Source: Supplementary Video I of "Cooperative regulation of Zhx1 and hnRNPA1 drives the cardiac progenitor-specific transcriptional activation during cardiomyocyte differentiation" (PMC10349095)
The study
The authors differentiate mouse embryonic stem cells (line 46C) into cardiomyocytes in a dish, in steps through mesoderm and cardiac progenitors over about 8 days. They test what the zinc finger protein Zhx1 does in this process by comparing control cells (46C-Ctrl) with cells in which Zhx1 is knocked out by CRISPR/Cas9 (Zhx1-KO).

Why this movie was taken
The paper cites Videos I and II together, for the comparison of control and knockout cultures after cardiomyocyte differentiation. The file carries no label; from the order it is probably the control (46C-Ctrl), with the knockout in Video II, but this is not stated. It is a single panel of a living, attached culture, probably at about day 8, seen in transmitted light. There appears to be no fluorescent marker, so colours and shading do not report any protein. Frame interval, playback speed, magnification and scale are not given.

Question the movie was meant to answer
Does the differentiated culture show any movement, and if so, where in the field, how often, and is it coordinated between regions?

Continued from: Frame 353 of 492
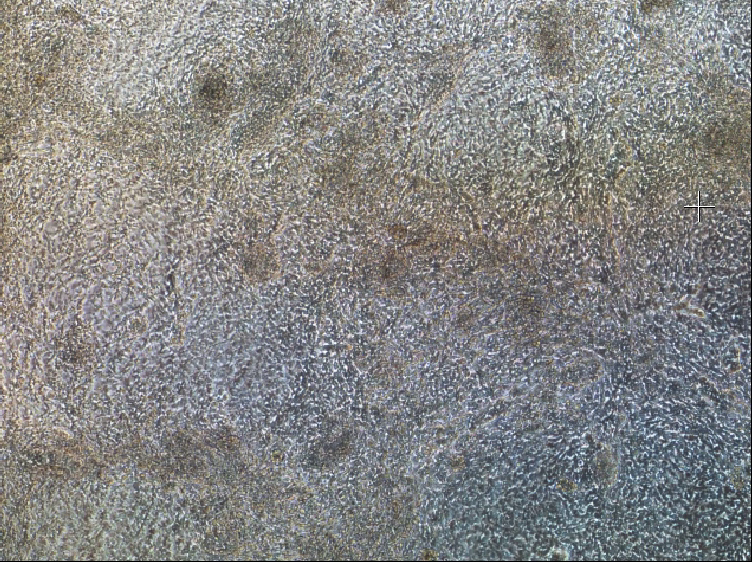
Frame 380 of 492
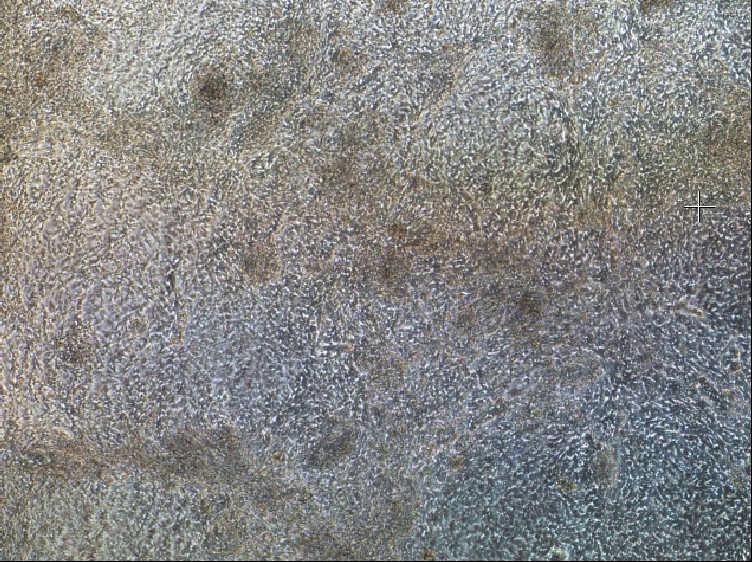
The culture fires its ninth central round, and the relay again runs outward from the clump left of centre. The clump draws together at 358 and lets go at 367. The region above the centre is relaxed at frame 362, bunched by 367, densest around 371 to 375 and easing by 380. Cells below the centre shorten at 371 to 375. By 380 the outer focus of the patch right of centre has condensed, and the lower-left ridge and its strand are thicker. The cycle, about 48 frames in the clump, still fits one dominant pacemaker area feeding delayed islands.

Before this, the right-edge patch finishes its contraction, dense to about 357 and fading by 362. The top-edge patch bunches from 358, about 7 frames after the right edge began, so the edge relay also keeps its order. The top edge and the clump start together this time only because the two relays happen to be in that phase. The right edge's lag behind the central onset has ranged over roughly 26 to 36 frames, so any coupling to the centre is probably loose.

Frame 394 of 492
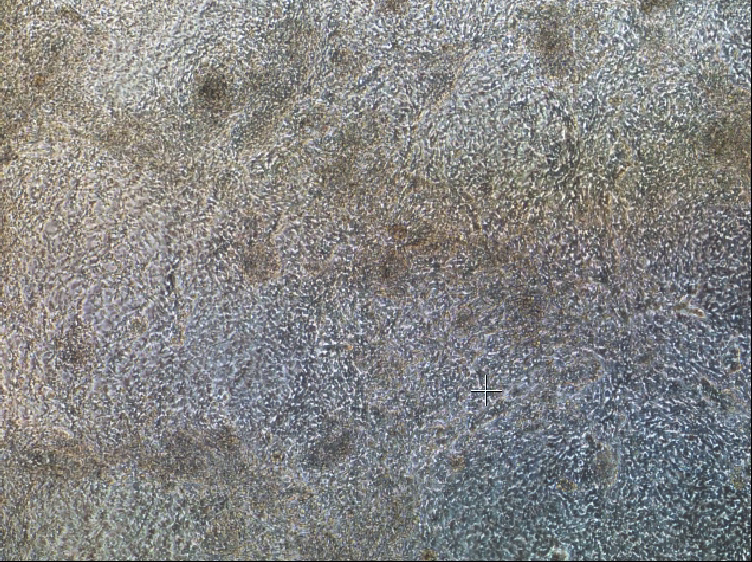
The culture finishes its ninth central round and goes into rest, while the muscle at the right edge begins its own contraction. The outer focus of the patch right of centre stays bunched to frame 382, loosens at 385 and is nearly clear by 387 to 389. The lower-left ridge's strand toward the bottom eases over the same frames, so the last-excited islands again recover together, probably as their calcium is pumped back into the sarcoplasmic reticulum.

The upper-left strand shortens at 390 to 397, about 57 frames after its last contraction. The central relay has already ended, so nothing in that relay is exciting it at this moment, which is the clearest sign yet of its own pacemaker.

The right-edge patch is still diffuse at 392 and distinctly denser, with its cells drawn together, at 394. This fast onset followed by slower fading in earlier rounds fits active shortening and then relaxation. It begins about 43 frames after its last onset, whereas the one before took about 53. The central beat varied less, and the patch has come back toward its usual lag, which fits either a second pacemaker that the centre partly entrains or an irregular one that does not need the centre.

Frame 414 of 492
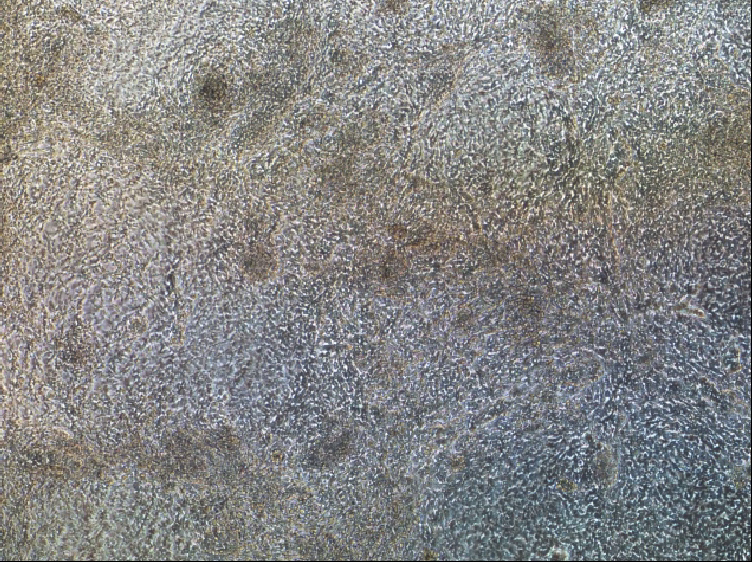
The edge relay runs again: the right-edge muscle relaxes as the top-edge patch contracts. The right-edge cells stay drawn together to about frame 397, loosen from 401, and are diffuse by 407 to 414. The top-edge patch bunches at 402 to 404, is densest to 407, and eases by 411 to 414. It again follows the right edge's onset, by about 8 frames, as it has in every round except the one it missed. Independent pacemakers should not hold that lag while both slip against the centre, so probably one excites the other, or both answer to an unseen source beyond the field.

The clump left of centre is compact from 406 to 414, about 48 frames after its last contraction, and so begins the next central round. The region above the centre is not yet clearly shortened at 414, which fits the clump's usual lead of 8 to 10 frames. The central beat varies less than the right edge's, so this edge relay entrains it only loosely, if at all.

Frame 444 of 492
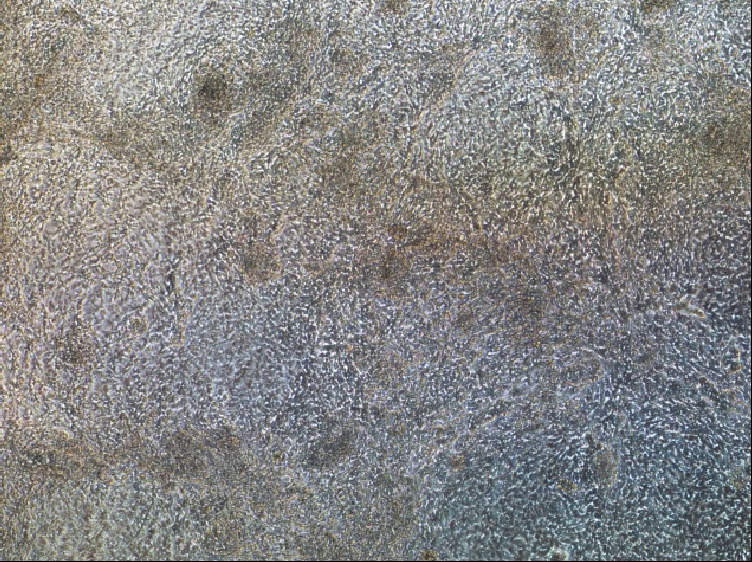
The culture fires its tenth central round through the same relay, on time. The region above the centre shortens at 415 to 419, about 9 frames after the clump left of centre and about 48 after its own last onset, stays dense at 424 and has relaxed by 429. Cells below the centre and the intermediate spot shorten at 424. The outer focus of the patch right of centre is densest at 429 and fades by 434 to 439, while the lower-left strand shortens at 429 to 434 and then clears. Both the pacing interval and conduction through the islands therefore keep their usual values.

The right-edge muscle is denser by 439 and drawn together at 444, about 44 frames after its last onset. Its start now trails that of the region above the centre by about 23 frames, against more than 30 two rounds ago. This wandering lag fits a separate rhythm, at most loosely entrained by the centre.

The upper-left strand shortens again from 443, about 53 frames after its last contraction and later still relative to the central beat, so it remains on its own slower rhythm.

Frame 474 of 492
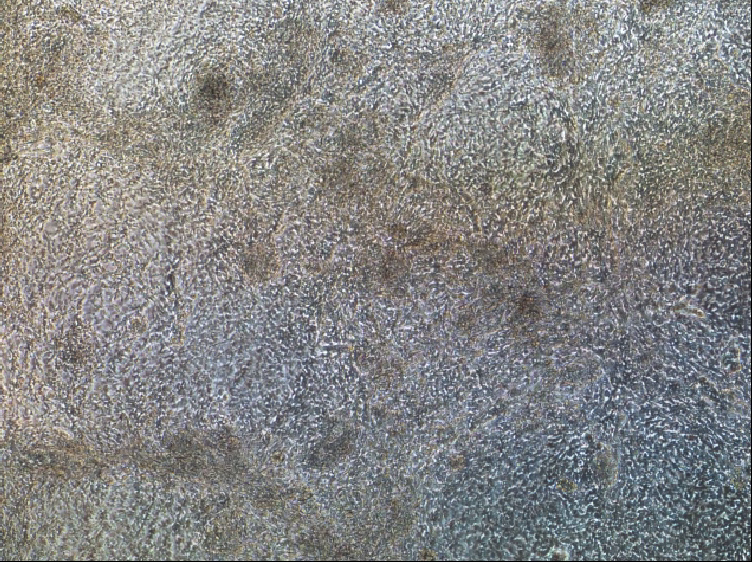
The culture runs its edge relay and then its eleventh central round, keeping both orders. The right-edge muscle, drawn together at frame 444, loosens from 446 and is diffuse by 454. The top-edge patch bunches from 446 to 449, is densest at 454 and eases from 459. The top edge again follows the right edge's onset by roughly 10 frames, strengthening the case that one excites the other or that both share a source. The upper-left strand, shortened at 444, relaxes by about 451.

The clump left of centre is compact at 451 to 464 and leads the central relay as before. The region above the centre is relaxed at 459, bunched at 464 and fading by 469 to 474. Cells below it shorten at 464 to 469, the intermediate spot is clear at 469, and the patch right of centre draws tightly together at 474, as the lower-left ridge and strand thicken. The central cycle, about 45 to 49 frames, is unchanged. Both relays kept similar intervals this time, which leaves loose entrainment between them possible but unproven.

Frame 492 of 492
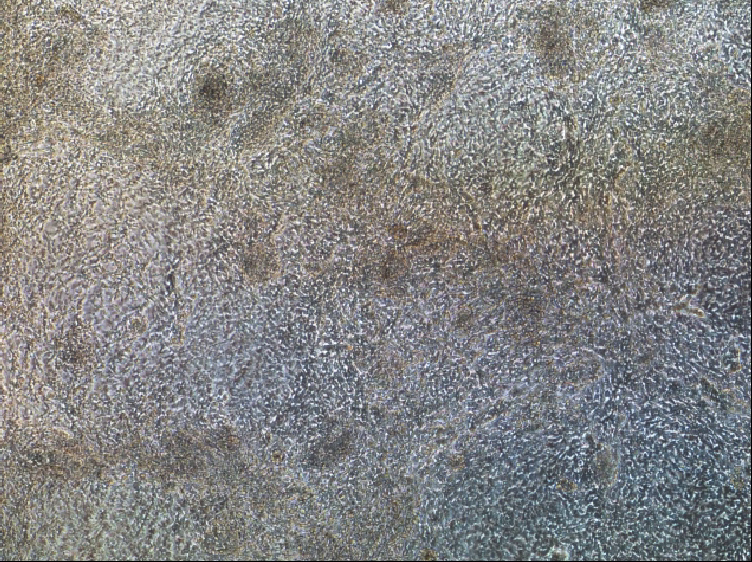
The culture completes its eleventh central round, and the right-edge muscle starts the next run of the edge relay. The patch right of centre, tightly drawn together at frame 474, loosens by 477 to 480 and is diffuse by 486, as the lower-left strand also relaxes. The right-edge cells are still spread at 483, bunched by 486 and remain so at 492, about 48 frames after their last onset. They trail the onset above the centre by about 22 to 26 frames, so the lag has stopped shrinking. Loose entrainment by the centre is possible, but this muscle contracted in phase with the centre in the early rounds, so it is not simply a late follower. The top edge, next in that relay, has not clearly shortened when the movie ends.

Overall, this culture beats regularly in probable cardiomyocyte islands. The central relay, led by the clump left of centre, recurs about every 47 frames. The edge relay runs slightly faster and the upper-left strand more slowly, about every 57 frames. Poor coupling between islands is the likeliest reason for several rhythms in one sheet, but the movie shows neither electrical activity nor genotype, so Zhx1's role needs the paired culture.

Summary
Islands of probable cardiomyocytes, embedded in a confluent sheet of mixed cells, beat in relay. Each shortens, thickens and transmits less light, then relaxes, presumably as calcium is released and taken back up. A small clump left of centre contracts first in each of ten full rounds, starting near 30, 75, 120, 169, 217, 263, 310, 358, 406 and 456. The region above the centre, already shortened at frame 1, follows it by about 8 to 10 frames, with intervals of about 43 to 52 frames (mean 47). Cells below, islands right of centre and the lower-left ridge come next, the ridge about 10 to 20 frames after the region above the centre. The right edge contracts on a slightly shorter cycle (39 to 53 frames, mean 45), and the top edge follows it by about 7 to 14 frames. A strand at the upper left beats more slowly (47 to 71 frames, mean 57). Probably, several groups of pacemaker cells drift to threshold separately, and gap junctions excite neighbours with delays. The image holds still for four or five frames at a time, so short lags are approximate. Neither electrical activity nor cell identity was recorded.

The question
The movie clearly shows rhythmic movement, with local but not global coordination. The moving regions are the clump left of centre, the region above the centre, the islands below and right of centre, the lower-left ridge, the top and right edges, the upper-left strand and the flank of the compact clump at upper left. Beats per minute cannot be given without a frame rate. Frames 120 to 146, 217 to 245 and 456 to 474 show the central relay. The right edge contracted together with the region above the centre at 38, 85 and 128, came slightly earlier at 169, and from 208 to the end trailed it by about 22 to 36 frames. In the companion Video II, only a few thick, cystic bodies twitch slightly and at different times, while the surrounding sheet shows no clear beat. The two cultures therefore differ in how much tissue beats, but neither file is labelled, so a Zhx1 effect cannot be assigned from the movies alone.

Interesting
The top edge drops a beat. The right edge fired early at 169, about 41 frames after its last onset. The top edge did not follow, and contracted next at 217, about 75 frames after its own last one. Refractory block between the two edges is the likeliest cause. Confidence in the missed beat is high, in the mechanism moderate. Pacing the right edge at shortening intervals under calcium or voltage imaging would test it.

At least three rhythms coexist. The right edge gained on the centre while the central relay kept its order, which argues against one re-entrant circuit through centre and edges, even though the late frames look like a loop. Confidence is moderate to high. Cutting the sheet between centre and edge should leave both beating if each has a pacemaker.

The clump left of centre may be the central pacemaker. However, cells far away at the lower right edge are displaced within about 5 frames of it in every round, so both might answer to an unseen source. Confidence is low to moderate. A wider field, or ablating the clump, would tell.

The oval mass near the bottom stays dark and is only tugged by its neighbours, while the clump at upper left is equally dark yet its flank tightens with each round. Piling up therefore does not predict contractility. Staining for cardiac troponin T and connexin 43, matched to a motion map, would identify the cells.

